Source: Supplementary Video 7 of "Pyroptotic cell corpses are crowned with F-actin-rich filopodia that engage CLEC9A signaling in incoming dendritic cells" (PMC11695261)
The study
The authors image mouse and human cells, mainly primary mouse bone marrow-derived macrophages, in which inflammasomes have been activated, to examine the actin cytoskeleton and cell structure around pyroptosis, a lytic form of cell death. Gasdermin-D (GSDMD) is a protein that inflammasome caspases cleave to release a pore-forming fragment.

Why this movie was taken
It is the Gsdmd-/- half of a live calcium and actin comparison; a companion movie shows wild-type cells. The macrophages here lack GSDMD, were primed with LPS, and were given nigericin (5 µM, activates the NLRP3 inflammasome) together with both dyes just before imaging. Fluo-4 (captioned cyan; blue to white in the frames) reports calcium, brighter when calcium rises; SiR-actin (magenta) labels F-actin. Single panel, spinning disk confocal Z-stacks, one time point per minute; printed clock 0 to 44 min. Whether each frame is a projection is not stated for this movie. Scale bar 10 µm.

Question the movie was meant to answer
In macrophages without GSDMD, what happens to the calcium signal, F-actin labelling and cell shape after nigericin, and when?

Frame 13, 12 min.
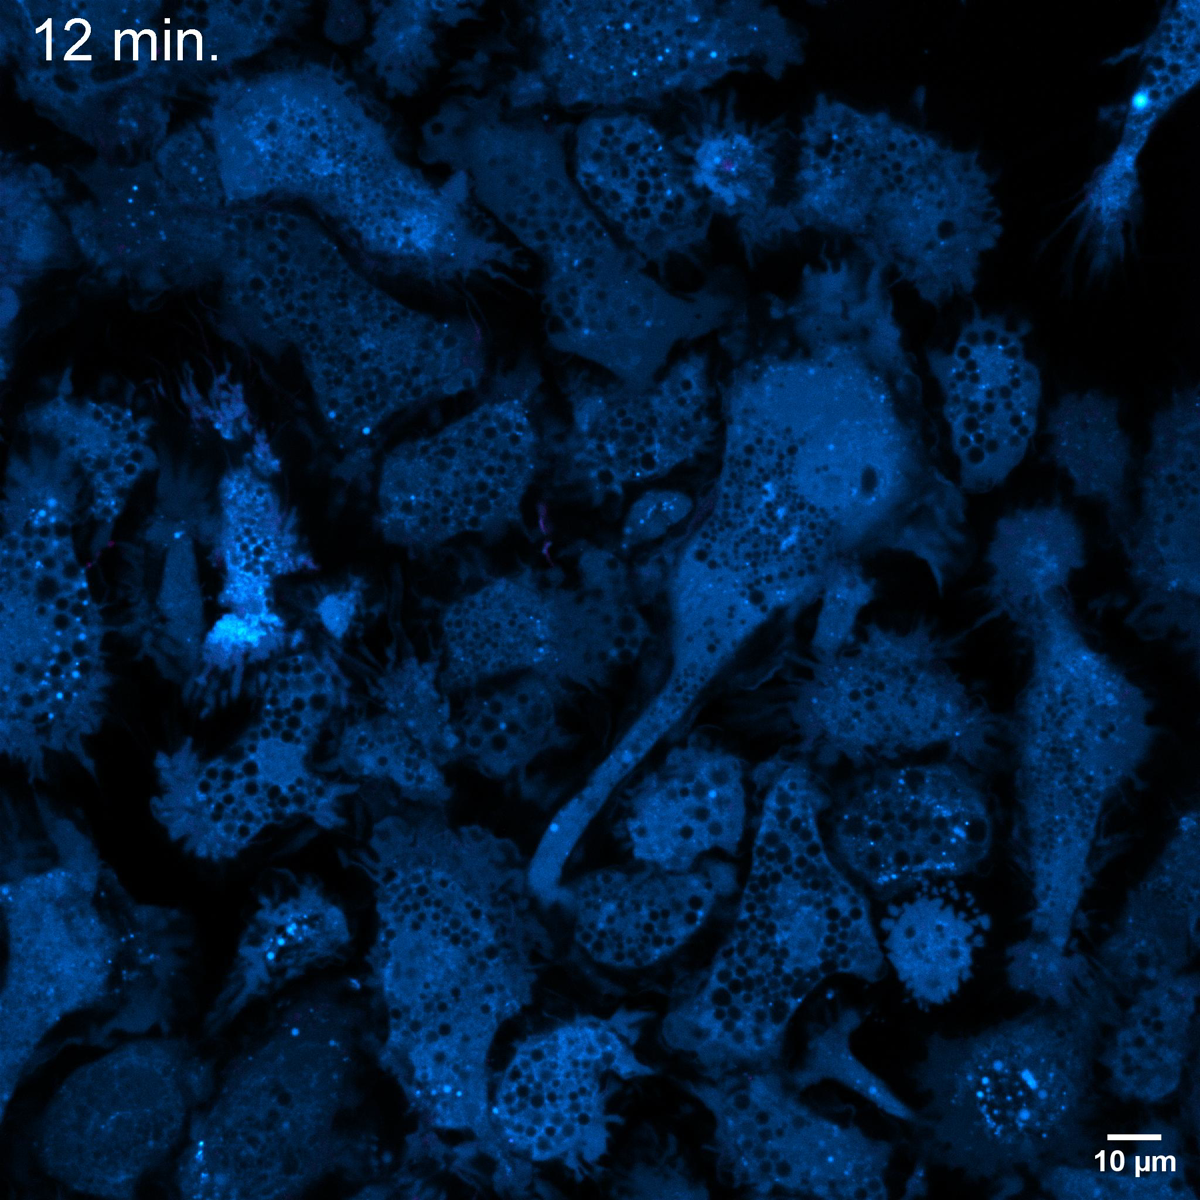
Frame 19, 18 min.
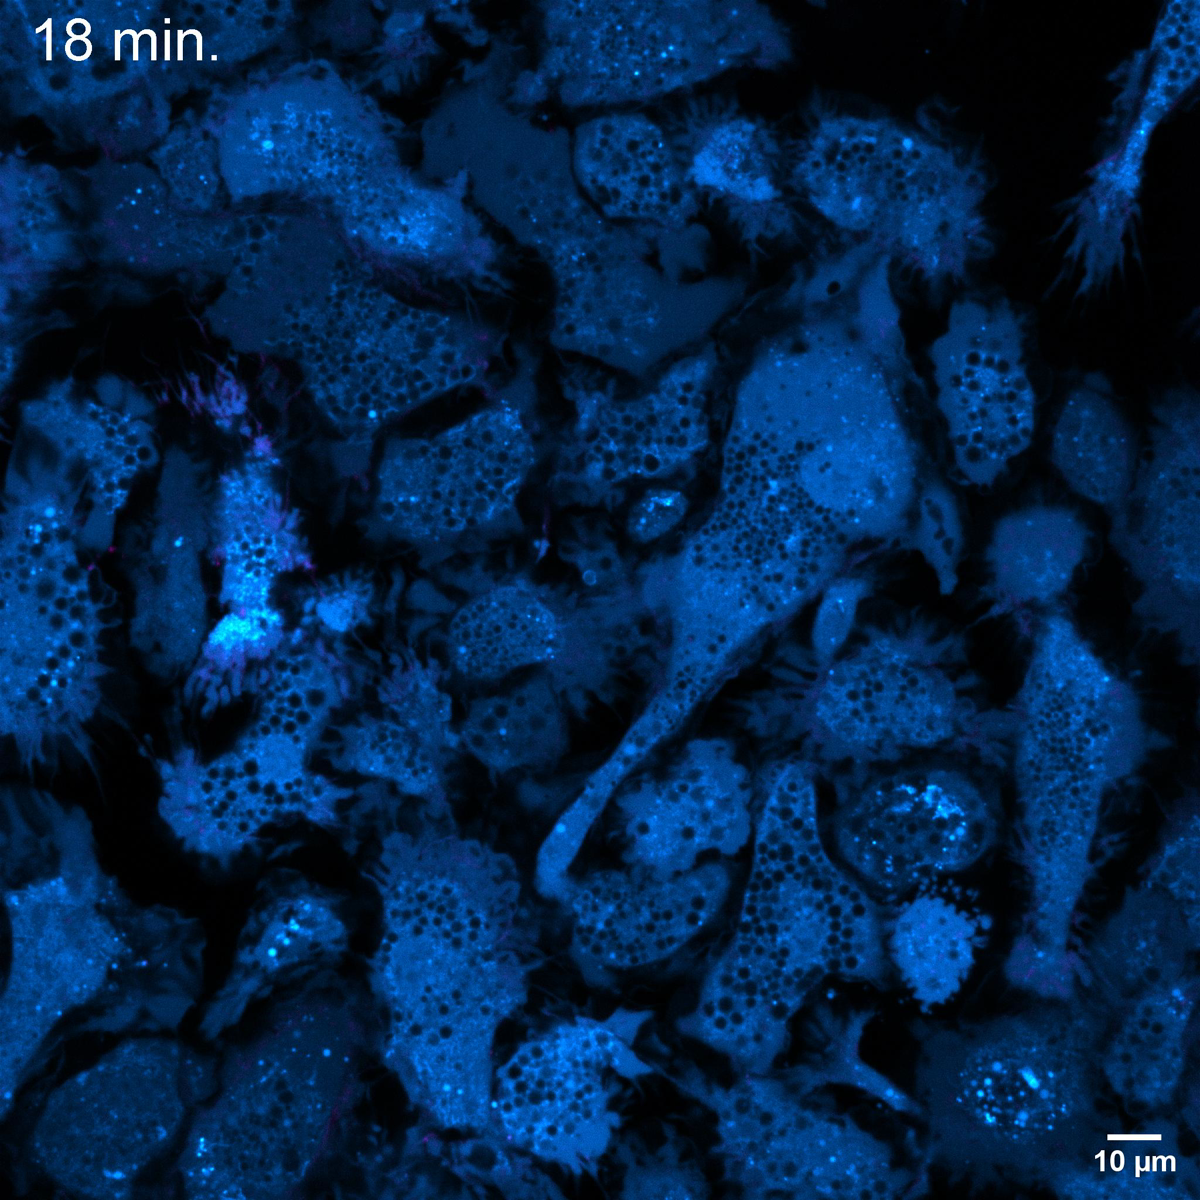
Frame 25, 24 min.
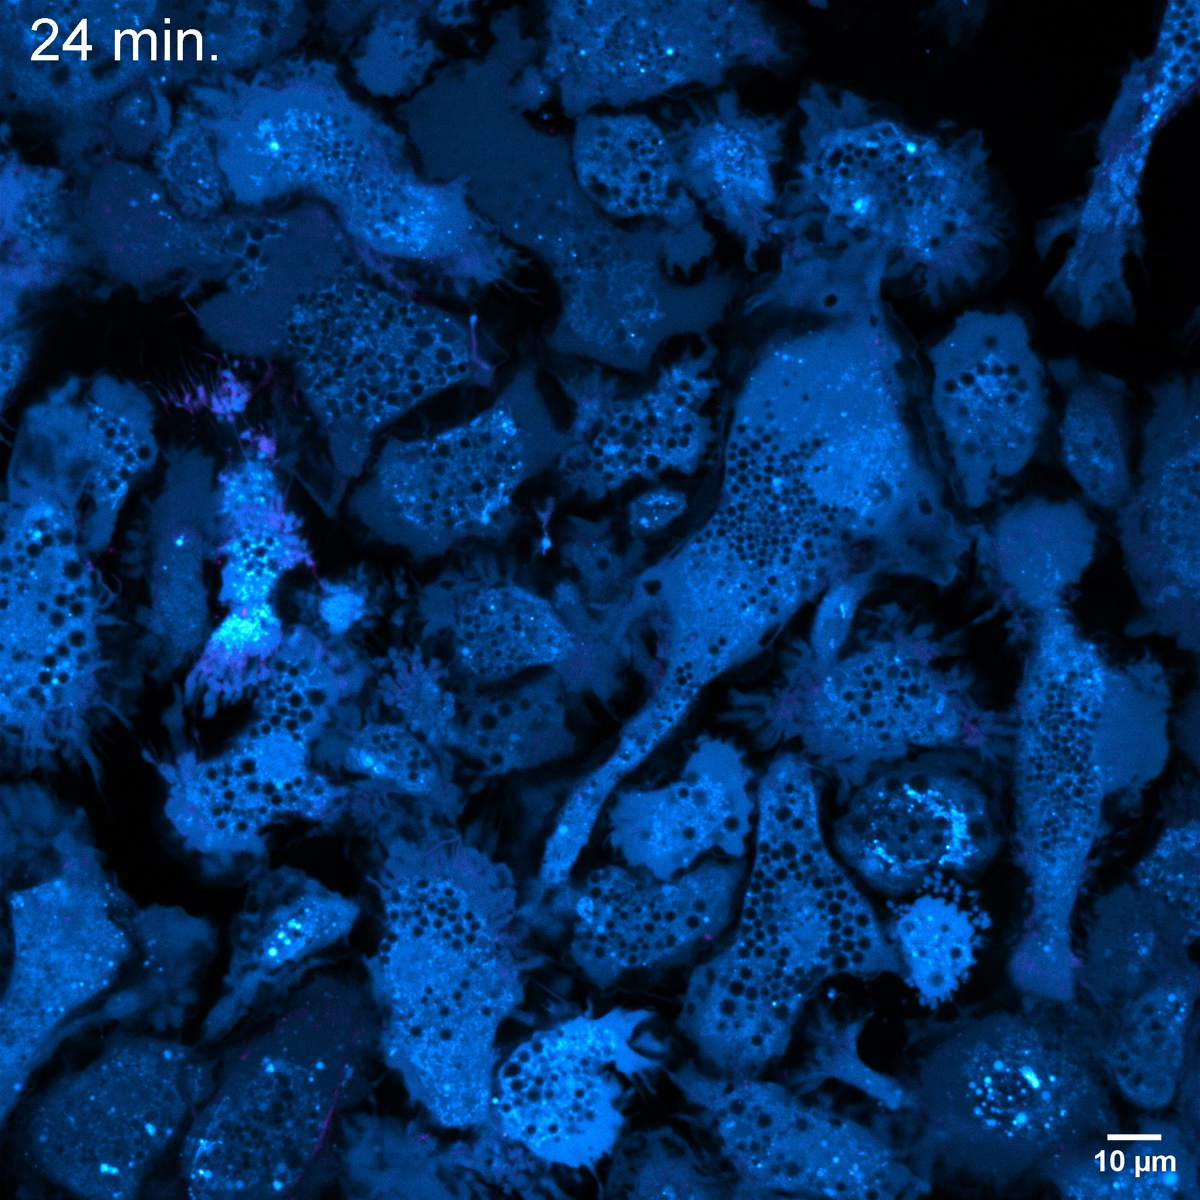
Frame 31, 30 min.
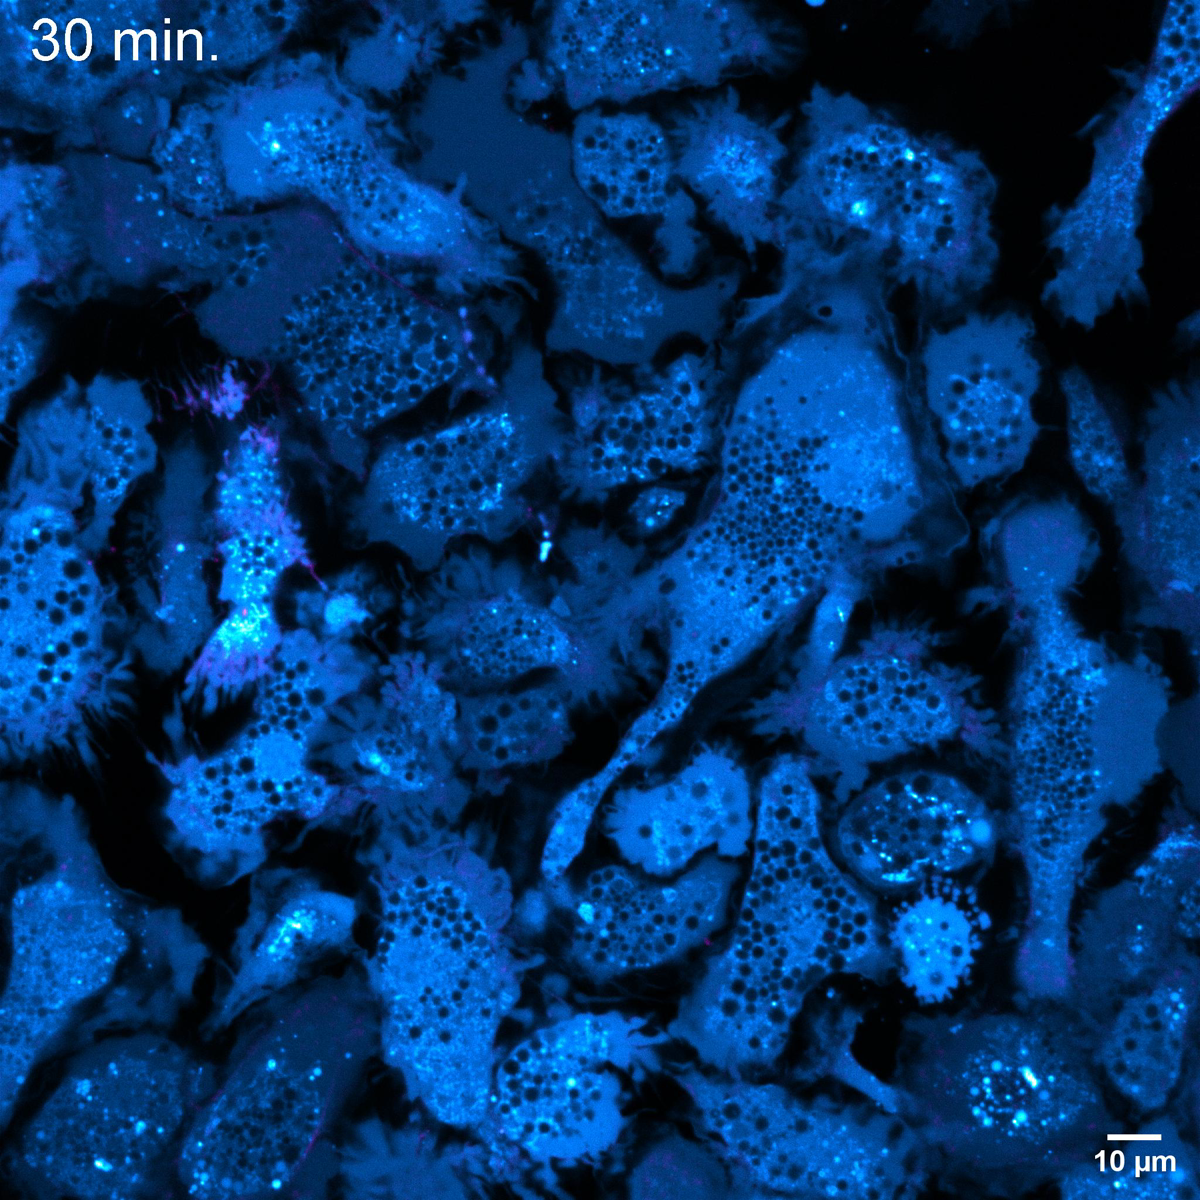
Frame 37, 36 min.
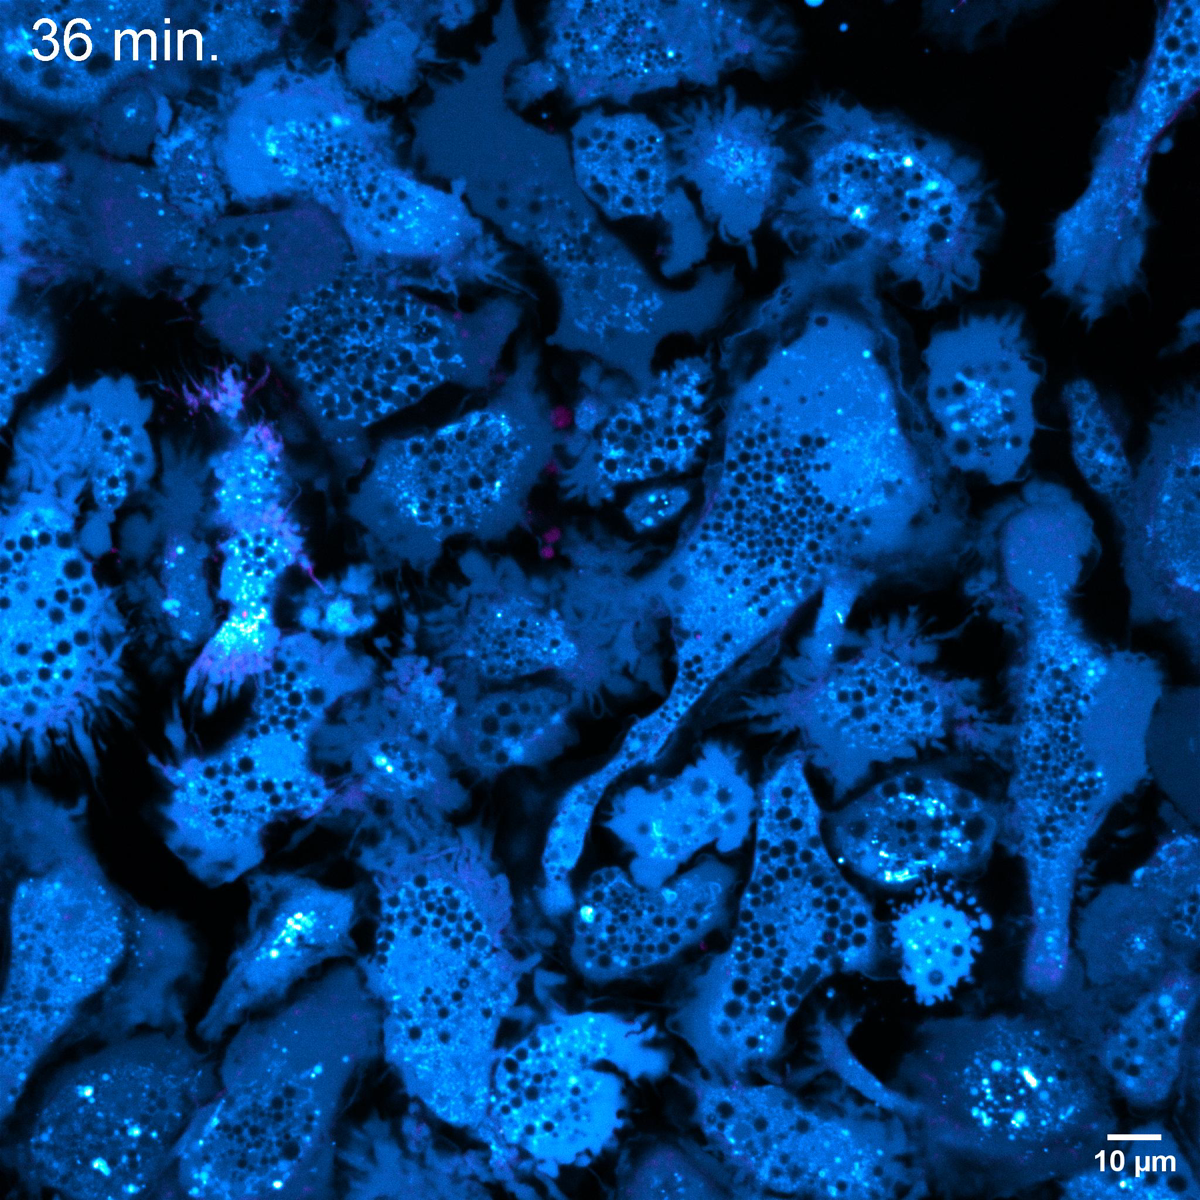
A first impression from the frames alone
A SiR-actin-positive fragment gains Fluo-4 signal and then loses it, a miniature surge and leak. A SiR-labelled wisp is visible here from about 10 min. It becomes an intense Fluo-4 spot around 26-30 min, then loses most of that signal at 31 min while SiR-labelled material stays in place. Earlier notes stress the loss; the preceding gain makes the sequence resemble, at fragment scale, the brighten-then-empty behaviour reported for wild-type cells. A fragment has few pumps and stores, so its calcium control and membrane could fail without any gasdermin. That would give a GSDMD-independent control for whether SiR labelling simply follows loss of membrane integrity; but SiR comes first here, which argues that permeability after dye loss is not the only route to labelling.

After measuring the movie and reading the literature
Tiny actin-labelled scrap brightens, then loses calcium dye
In one movie of macrophages that lack gasdermin D, one small actin-dye-labelled scrap lying between intact cells brightened strongly for calcium dye, lost almost all of it within one to two minutes, and rounded into actin-dye-filled spheres, resembling in miniature what dying wild-type cells do.

What could not be tested comes first. There is no membrane or death dye, raw Z-stack, untreated control or second Gsdmd-/- movie, and no tool calls remain. Leak, calcium and F-actin are inferences, and the cause is untested. The count is one full case and one partial case in one movie.

The paper reports that macrophages without gasdermin D do not take up calcium after nigericin. The first reader saw a small actin-dye-labelled wisp between intact cells that brightened for calcium dye and then lost it.

That sequence is there. An SiR-positive strand appears at 9-10 min, then fades. A compact body at the same place, 3.6 by 2.1 µm, brightens about threefold between 23 and 28 min while the whole field rises by about 15%. Its Fluo-4 index is 372 at 30 min, 91 at 31 and 55 at 32, with no drift and no fall in the field. Afterwards the SiR-labelled material rounds into two filled spheres; its sum rises 2.6-fold from the first clean frame, mostly through area, and later declines.

A second strand brightens for six minutes, then dims as it breaks into beads. It does not gain SiR afterwards, so it repeats the calcium part only.

The best explanation, at about 60%, is that a small actin-containing scrap of cell lost calcium control and then its membrane barrier. For whole wild-type cells the paper plots the same order in Fig. 2c, and the authors say SiR-actin as used enters mainly permeable cells.

The reader's inference from "SiR comes first" is not settled. A weak SiR signal does precede the loss (red 10-14 against 3 in matched pixels). But the early wisp faded before the surge, and a separate swelling lay beside the strand, so the same compartment is not proven. SiR may also have risen during the surge, where display colours interfere. Against a simple rule that leak brings label, two of two wild-type blebs with complete Fluo-4 loss stayed SiR-low, though for only 1-2 min. SiR-only spheres without a seen calcium phase also occur in this field, which keeps a chance neighbour possible.

I opened Fig. 2, Extended Data Figs 4 and 5, and parts of the text and review file; none mentions the fragment. The nearest opened paper is the source itself. Migrasome rupture, pearling and apoptosis of Gsdmd-deficient macrophages are known. What is left as new is one fragment-scale case, which does not contradict the paper's claim about whole cells.

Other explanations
(a) A separate Fluo-4-bright swelling lying against the SiR strand, with its own fate: about 15%. For: a round swelling lies beside the strand early on, and there is no Z-stack. Against: the SiR bodies of frame 32 have the position and outline of the bright bodies of frame 31.
(b) Apoptotic body or string in secondary necrosis, possibly GSDME-driven: about 15% as a distinct origin. For: Gsdmd-/- macrophages undergo caspase-1-dependent apoptosis. Against: I noticed no dying parent cell nearby, but did not test this systematically.
(c) Trigger by nigericin, the actin probe or light: not separable from the main explanation without an untreated movie.
(d) Display, focus or frame artefact: under 5%; no drift or splice at frames 31-32.
(e) Probe aggregate without membrane: about 5%; it held and abruptly lost a dye and then became filled spheres.

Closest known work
Nearest, opened: PMC11695261 (source). Same: Fluo-4 rise, loss, then SiR gain in whole wild-type cells. Left as new: one cell-free-looking fragment doing this in a Gsdmd-/- culture.
Opened passages: PMC9023195, migrasomes on retraction fibres can rupture and release contents; the passages returned give no live calcium surge before rupture.
Opened passages: PMC11473597, calcium promotes migrasome formation, with tube pearling, leakage or rupture; calcium acts in formation, not overload.
Opened passages: PMC6505044, caspase-1 apoptosis in Gsdmd-deficient macrophages; GSDME-dependent secondary necrosis shown in CL26 cells, unresolved in macrophages; whole cells.
Abstracts only: PMC4490561 (beads-on-a-string in apoptotic monocytes), PMC13631255 (calcium influx and repair delay secondary necrosis), PMC9950420 (two-stage migrasome swelling).

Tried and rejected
A movie-wide search for abrupt Fluo-4 loss returned dozens of hits, mostly moving puncta or the frame-43 flash; not every hit was inspected, so the frequency of such fragments is unknown. Among the hits inspected, only this site and strand 2 had matched SiR-positive material.
A bright sphere at upper right (frames 12-15) vanished at frame 16 with no SiR left there; it may have moved, so it is not used as a control, but it does not support the reading.
An SiR-only sphere of about 3.8 µm at x 560, y 415 (frames 37-42) had no visible Fluo-4 precursor; a smaller one at x 437, y 297 appeared at frame 38 and was gone from its spot by 41. Drifting SiR-only spheres therefore exist in this field.
A vacuole near strand 2 flashed with Fluo-4 for one frame (32); unexplained.
Alignment of 1,275 wild-type tiles: median tile red 9 to 51 over 17 min after Fluo-4 collapse; tiles are not independent cells, and pre-collapse red is contaminated by display colours.
My earlier wording that the SiR label became "several times stronger" is withdrawn: from the first clean frame the sum rises 2.6-fold, mostly by area.

